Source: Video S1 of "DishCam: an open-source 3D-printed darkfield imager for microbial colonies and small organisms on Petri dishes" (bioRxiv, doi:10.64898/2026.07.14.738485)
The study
The authors build a low-cost imager in which an LED strip lights a Petri dish from below at a shallow angle and a Raspberry Pi camera looks down from above. They test it on several organisms, including bacteria, trypanosomes, worms and the social amoeba Dictyostelium discoideum.

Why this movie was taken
It is the Dictyostelium test case. It shows a whole dish (90 mm in the matching figure) in a single field, with no stitching and no fluorescent label. Brightness is light scattered by material on or in the agar; clear areas look dark. The blue colour is not explained in the paper and should not be read as a marker. Strain, cell density and medium are not given. One image per minute for about 6 h (368 frames); no printed clock or scale bar. The dish rim and parts outside it are also in view.

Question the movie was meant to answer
How does the arrangement of the amoebae across the dish change over the hours filmed, and at what spatial scales can this be seen without labelling?

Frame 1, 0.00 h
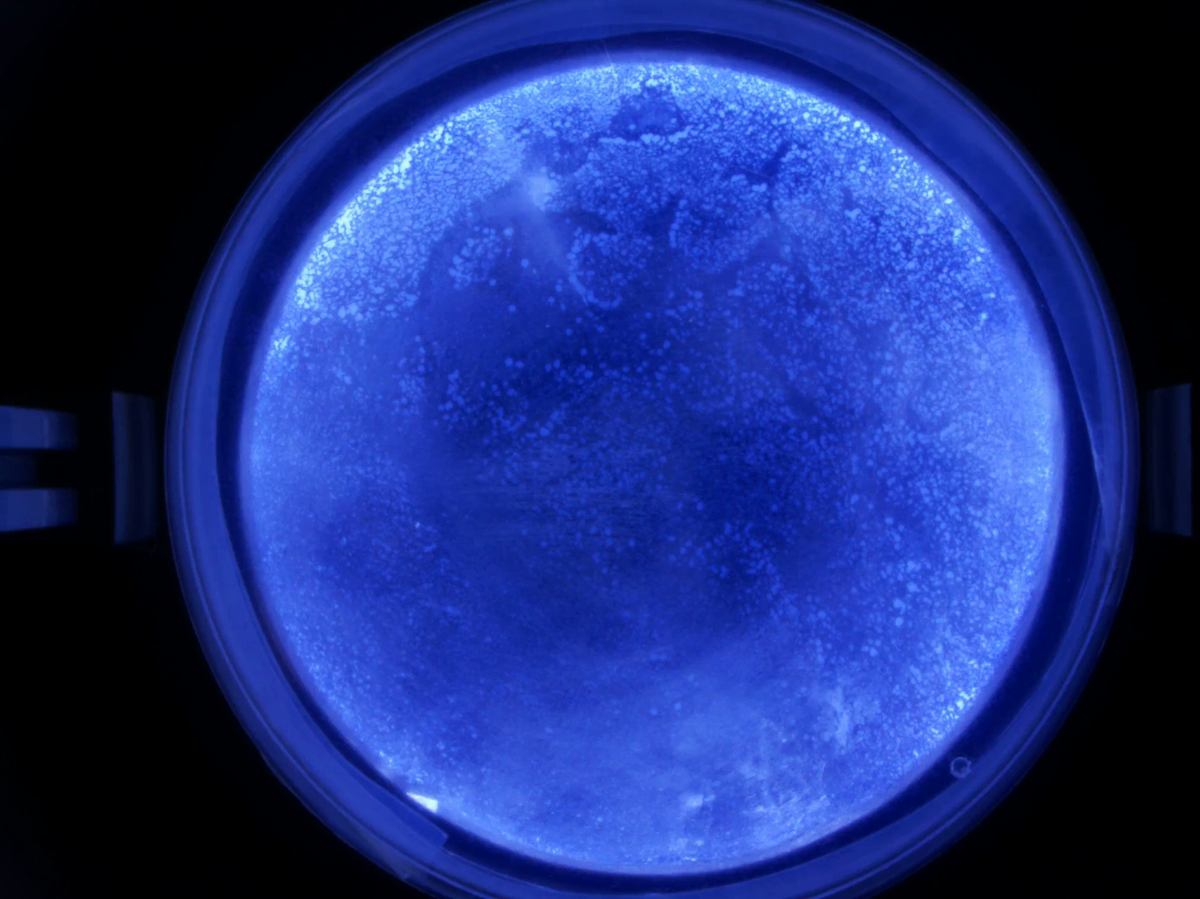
Dictyostelium amoebae live as separate cells, about 10 µm across, that crawl and eat bacteria. From other work, starvation changes their behaviour: they release cAMP in pulses every several minutes, neighbours sense it through cAR1 receptors, relay it and crawl toward its source, while secreted phosphodiesterase clears the signal between pulses. Waves of cAMP can thus organise millimetre- to centimetre-wide territories, in which cells join into streams, then mounds, and later slugs and fruiting bodies. The movie asks how much of such rearrangement scattered light alone can reveal across a whole dish.

Single amoebae are far too small to resolve here, so the pattern reports local cell density and surface texture. The population is already uneven. Near part of the rim, material forms a crowded mosaic of roughly millimetre-sized patches separated by narrow clear gaps; further in, discrete rounded spots lie scattered, and elsewhere the layer is a smooth or finely grained haze. The patches are probably cell clusters or early aggregates, but uneven plating, residual bacteria or agar texture could contribute, and edge lighting may exaggerate density at the rim. I see no clear spiral waves or converging streams, and one frame cannot establish whether the cells are starving or signalling.

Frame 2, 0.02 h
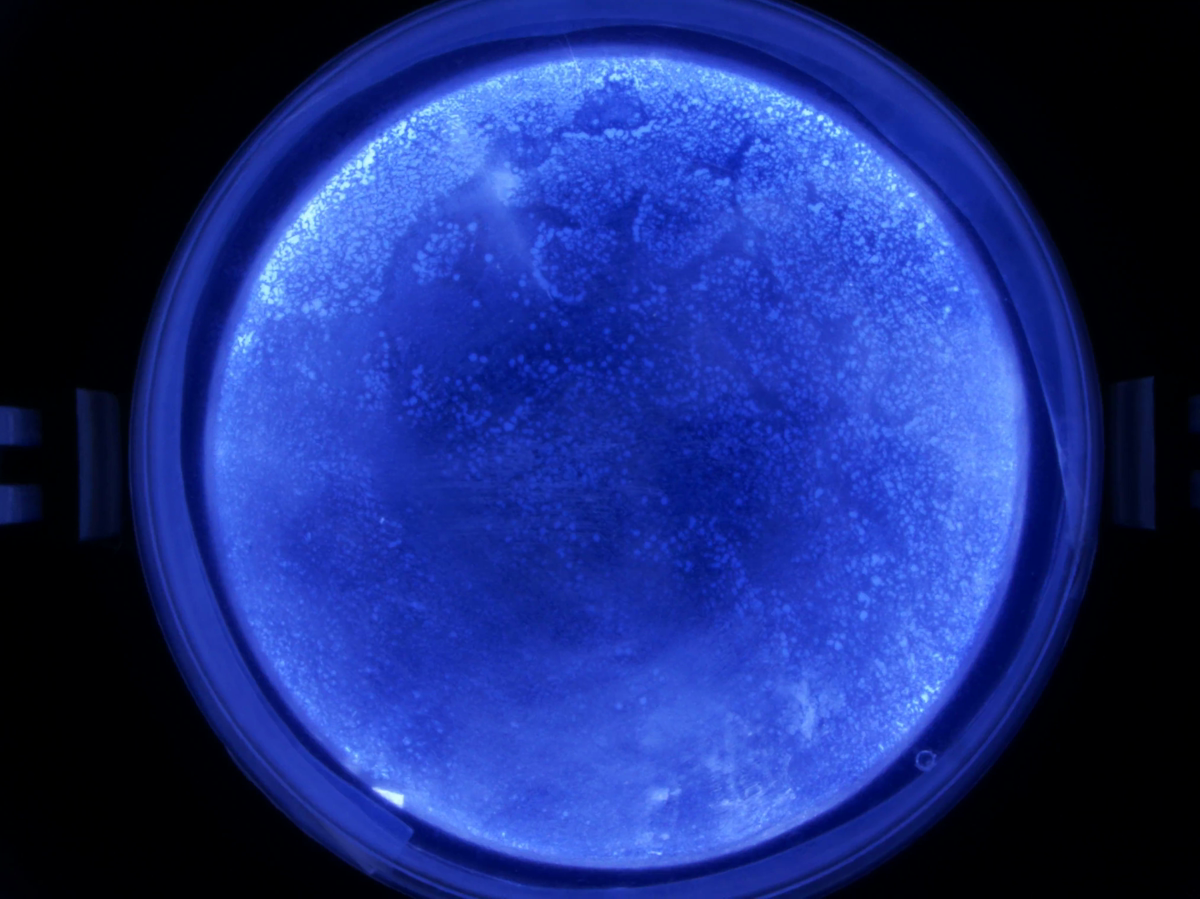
The amoebae have not visibly rearranged in this minute. The same mosaic of patches near the rim, the same clear gaps and the same scattered spots further in all persist. The whole pattern has moved by nearly 4 mm together with the dish and its holder, so this is a shift of the camera or stage, not migration.

That stability is expected. From other work, Dictyostelium cells crawl at roughly 10 µm per minute, about one cell length and far less than the width of a patch, so even a population actively moving toward cAMP would look still here. A cAMP wave travels faster, at a few hundred µm per minute, and can alter scattering because cells elongate as it passes, but I see no such bands. Their absence from two frames does not rule out signalling. The patches are at least stable over a minute, but whether they are aggregates or fixed surface texture can only be judged over tens of minutes.

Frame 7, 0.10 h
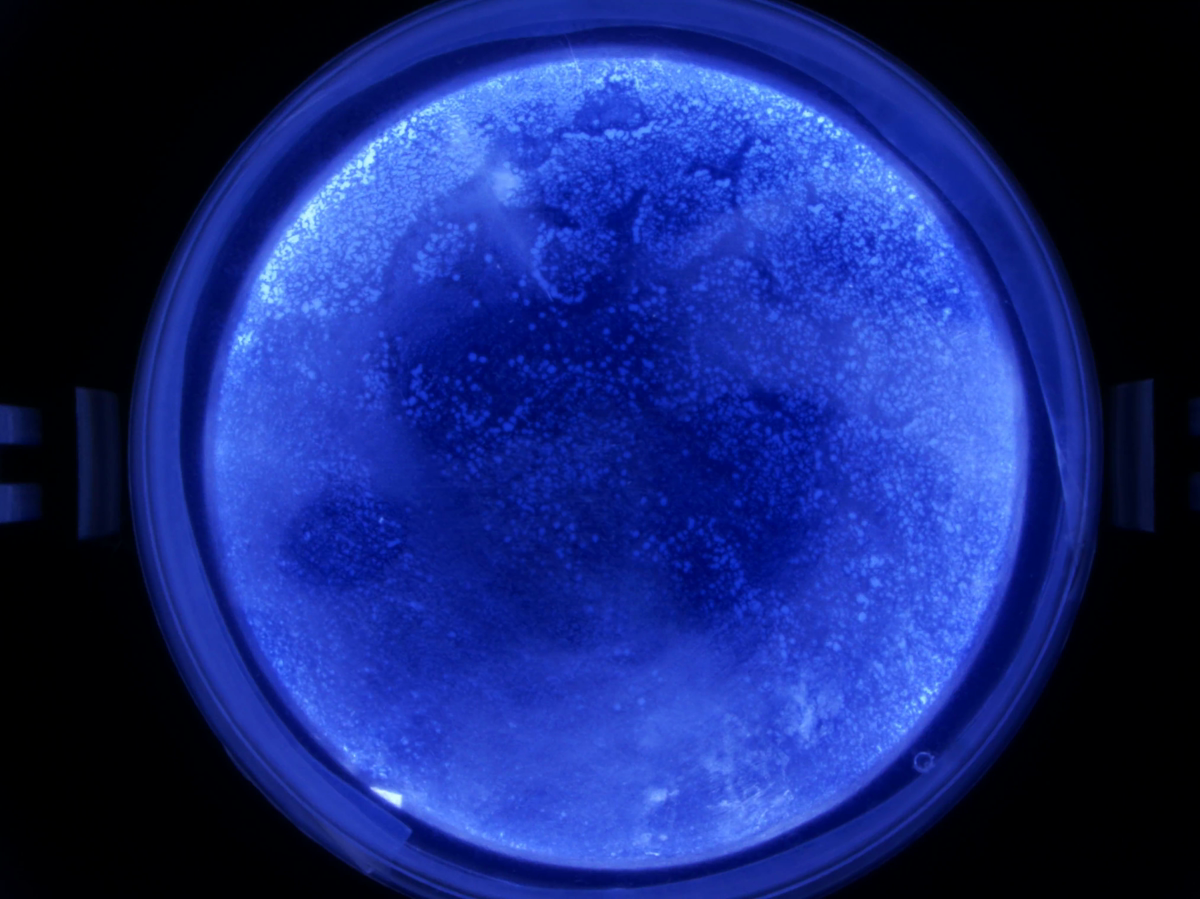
The amoebae have probably not rearranged over these five minutes. What changes is a haze that thins steadily over the middle of the dish, while a separate, roughly centimetre-wide patch clears to one side. The scattered spots keep their places and simply stand out better against the darker ground.

At about 10 µm per minute (from other work), cells would crawl only some 50 µm in this time, so migration could not empty areas centimetres wide. A cAMP wave would travel only a millimetre or two and should appear as a moving band, not several irregular areas darkening in place. Fine condensation evaporating from the lid or dish, or a drying surface film, is more likely.

This corrects my first note: part of the haze I read as a cell layer is probably moisture. The rounded spots and rim mosaic could also be water droplets, so calling them aggregates is less secure until they move, merge or evaporate.

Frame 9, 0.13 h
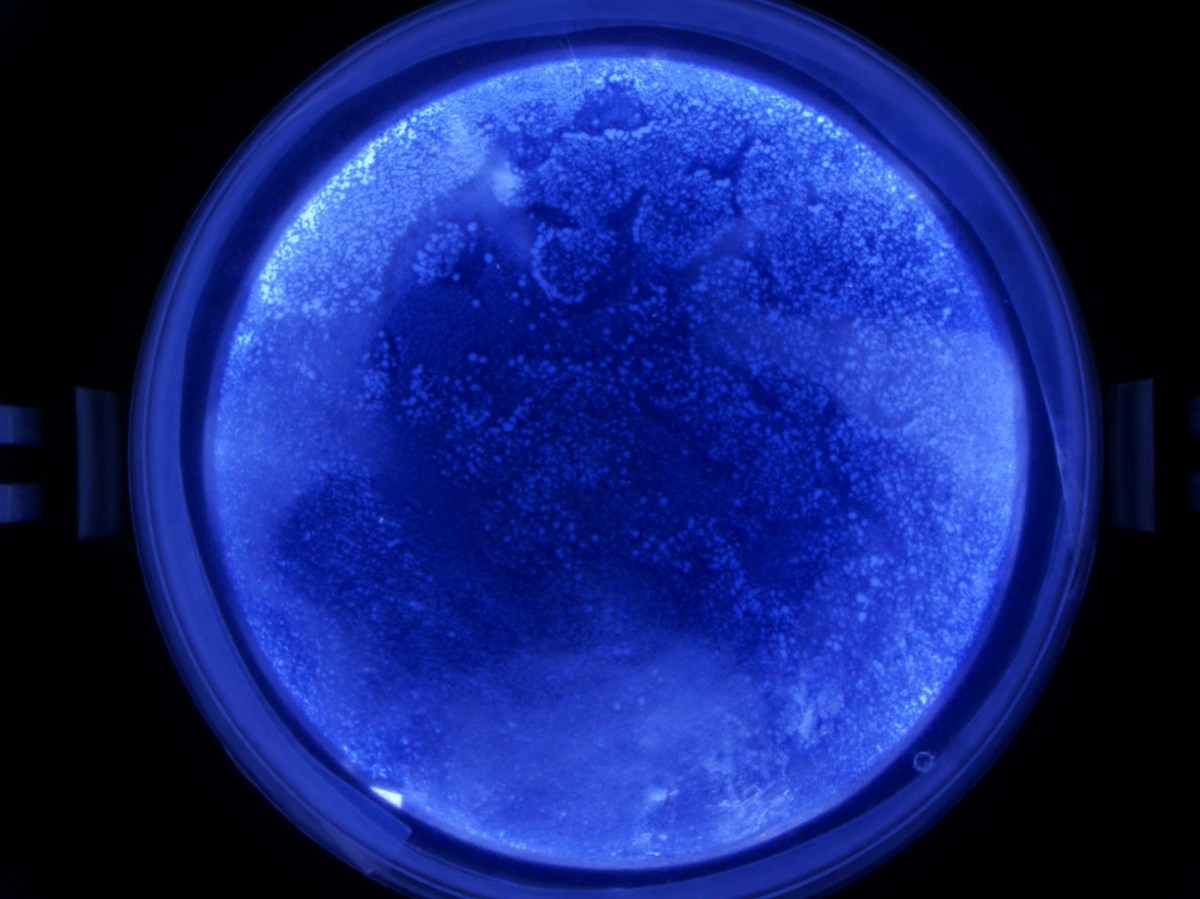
The amoebae again show no detectable rearrangement. The haze keeps clearing: the dark central area spreads outward in several directions, and the separate cleared patch to one side widens and begins to join it. The edges advance by a few millimetres in two minutes, on the order of a millimetre per minute. That is about a hundred times faster than these cells crawl and several times faster than the cAMP waves known from other work, which strengthens the case for evaporating moisture.

The spots, including those along curved borders nearer the rim, neither move nor merge, and they do not visibly shrink as the haze goes. That would fit cell clusters, but large droplets also outlast fine mist, so their identity stays open. Between the spots the cleared ground scatters little light, so any amoebae there are probably too sparse, or in too thin a layer, to register at this scale.

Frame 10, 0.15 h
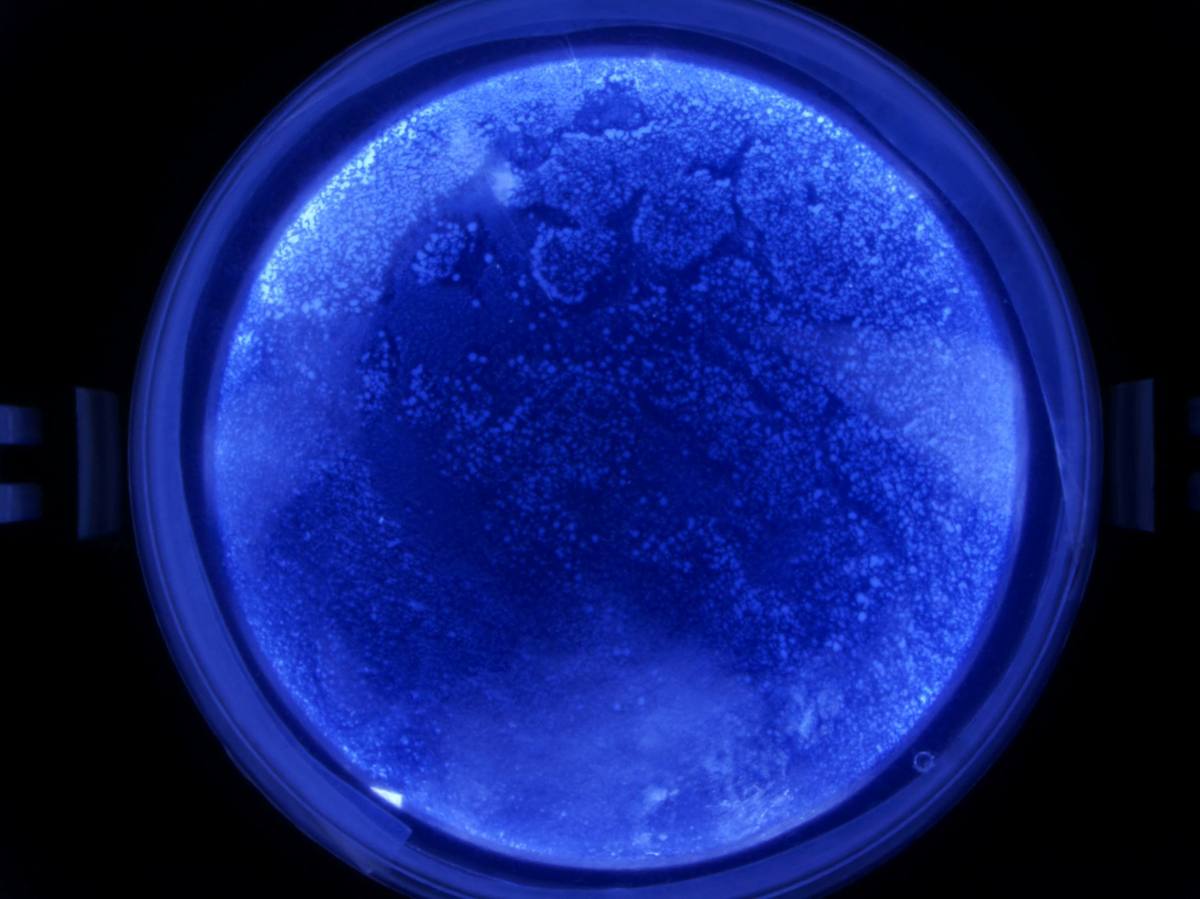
The amoebae still show no detectable movement, but the overlying haze is going faster than before. On one side of the dish a tongue of haze pulls back toward the rim by up to about a centimetre in one minute, and the separate cleared patch on the opposite side has now largely joined the central one. My earlier figure of about a millimetre per minute is therefore too low here. A very thin film probably vanishes almost at once over a broad area, so its edge seems to race. Neither crawling nor cAMP relay could account for that.

The retreat uncovers more spots and narrow clear gaps. Some spots were already faintly visible through the haze in the same places, so they are being revealed rather than newly formed by cells gathering. Their spacing and size look unchanged, which still does not separate cell clusters from larger water droplets. No streams or wave bands appear in the newly cleared ground.

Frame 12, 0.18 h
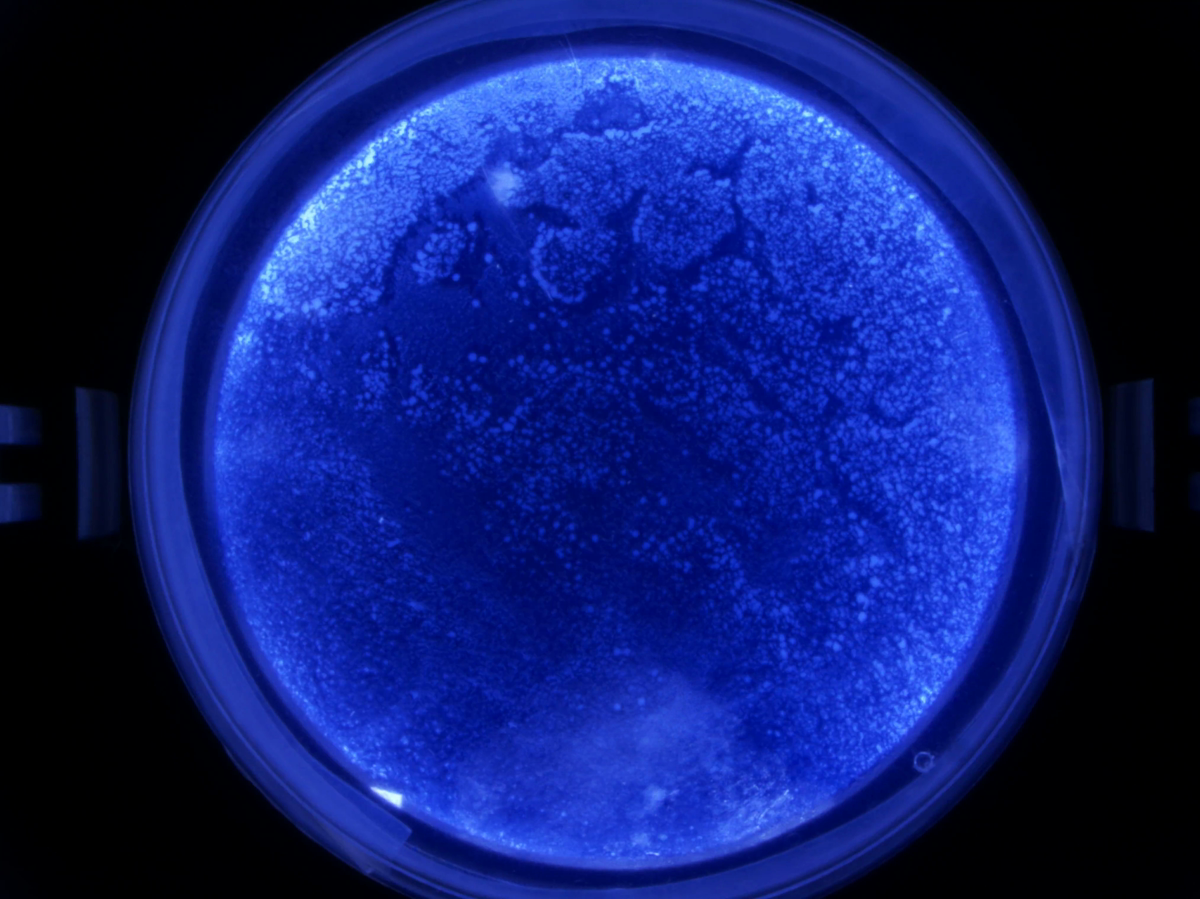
The amoebae still show no detectable rearrangement, while the overlying moisture is almost gone except near one part of the rim. In two minutes the haze on opposite sides of the dish largely clears, and a streaky patch beside the remaining haze disappears too, so that patch was probably moisture as well.

The newly exposed ground carries spots and clear gaps continuous with those around it, and spots already visible keep their positions. Their arrangement is therefore not created by the retreating haze, but whether cells made it is still unclear. Many spots look roughly 0.5 to 1 mm wide, judged against the 90 mm dish. In other work, Dictyostelium mounds are usually a few tenths of a millimetre across and are fed by streams, which I do not see. Unless glare enlarges them, the larger spots are thus bigger than typical mounds, which tilts me toward water droplets. If so, they should shrink or vanish as drying continues; cell clusters should persist.

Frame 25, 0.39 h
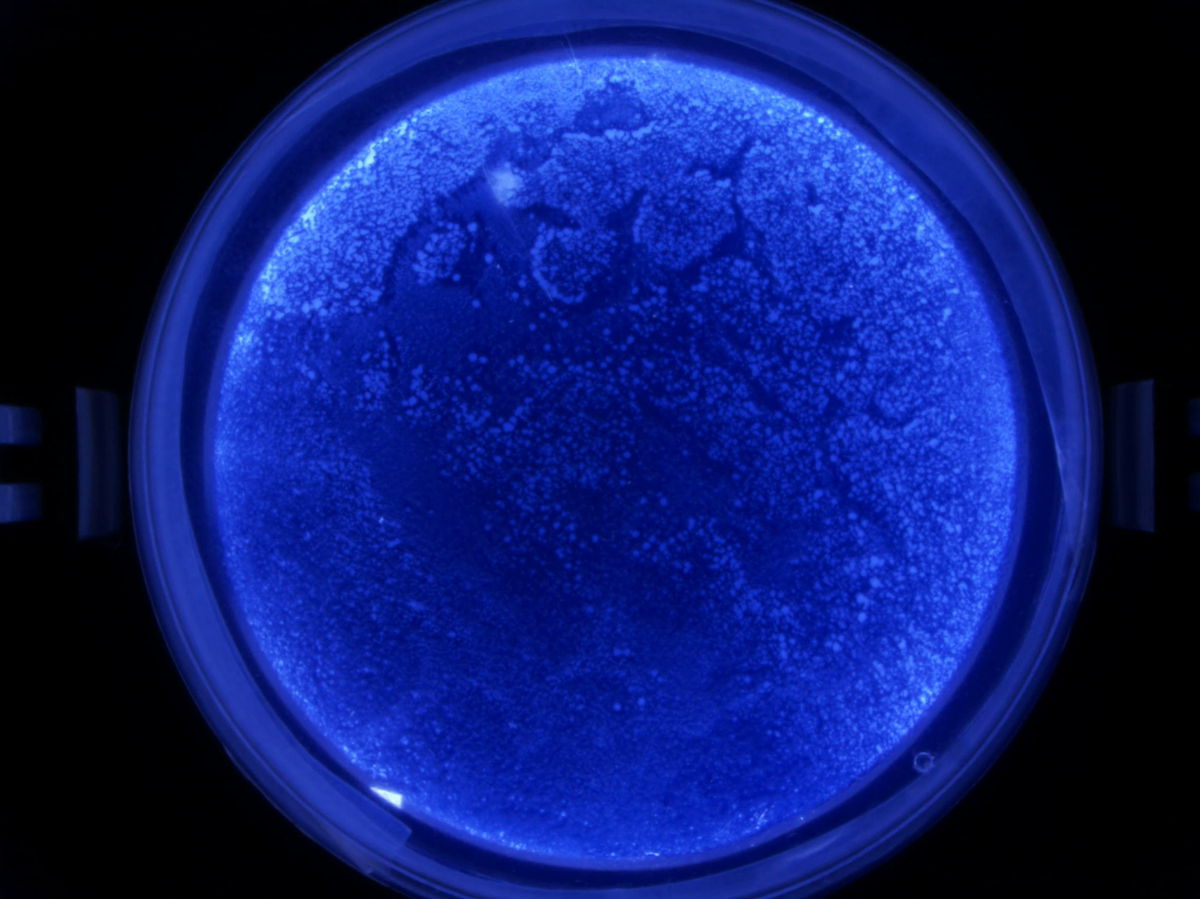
The amoebae still show no detectable rearrangement, and with the moisture gone the dish has settled. The last haze near the rim has nearly all cleared within the first two minutes or so; a faint remnant then fades, and the following ten minutes look static. The haze leaves a finely grained layer with a few spots, which may include a thin lawn of cells or simply agar texture.

The spots neither shrink nor merge after the mist has gone. By the test I set earlier, this weakens my lean toward water droplets, though large droplets could persist in a humid closed dish.

At about 10 µm per minute (from other work), amoebae would crawl roughly 0.1 mm in this interval, about one pixel here, so slow gathering could go unseen. A cAMP wave would cross several millimetres, yet no travelling band appears. The population is probably not yet signalling in synchrony, or its shape changes scatter too little light to register.

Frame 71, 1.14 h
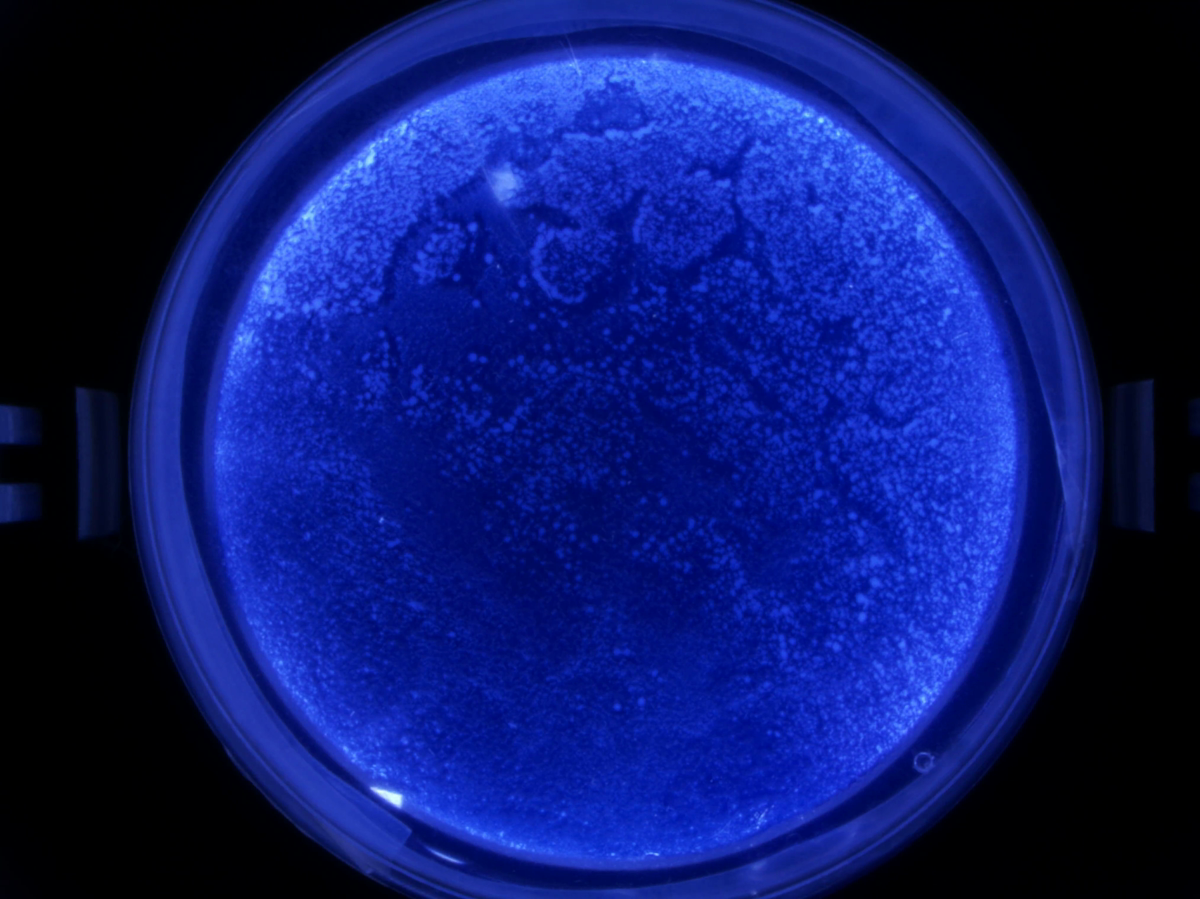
The amoebae have still not gathered after 45 minutes, but they are probably just beginning to signal in synchrony. From about 1.0 to 1.1 h, a first faint band of altered scattering appears at several places in the crowded layer near the rim, out of step from place to place; for the preceding half hour there is none. It changes local brightness by well under one per cent, so it shows only when successive minutes are compared. The dish wall does not share it, which argues against a lamp fluctuation. In other work, cAMP waves were first detected as light-scattering waves, because cells move in local synchrony as the signal rises (PMC6478855). One band is not yet a rhythm, so this reading is provisional.

Net migration remains undetectable. At about 10 µm per minute (from other work), cells moving steadily toward a cAMP source could cover nearly 0.5 mm, about the width of a smaller spot. Yet the ring-like groups, clear gaps and scattered spots keep their places, with no streams or merging, so the population is still before streaming.

Many spots toward the middle become slightly fainter. Slow evaporation of droplets or loosening of cell clusters could do this; growing aggregates should become brighter.

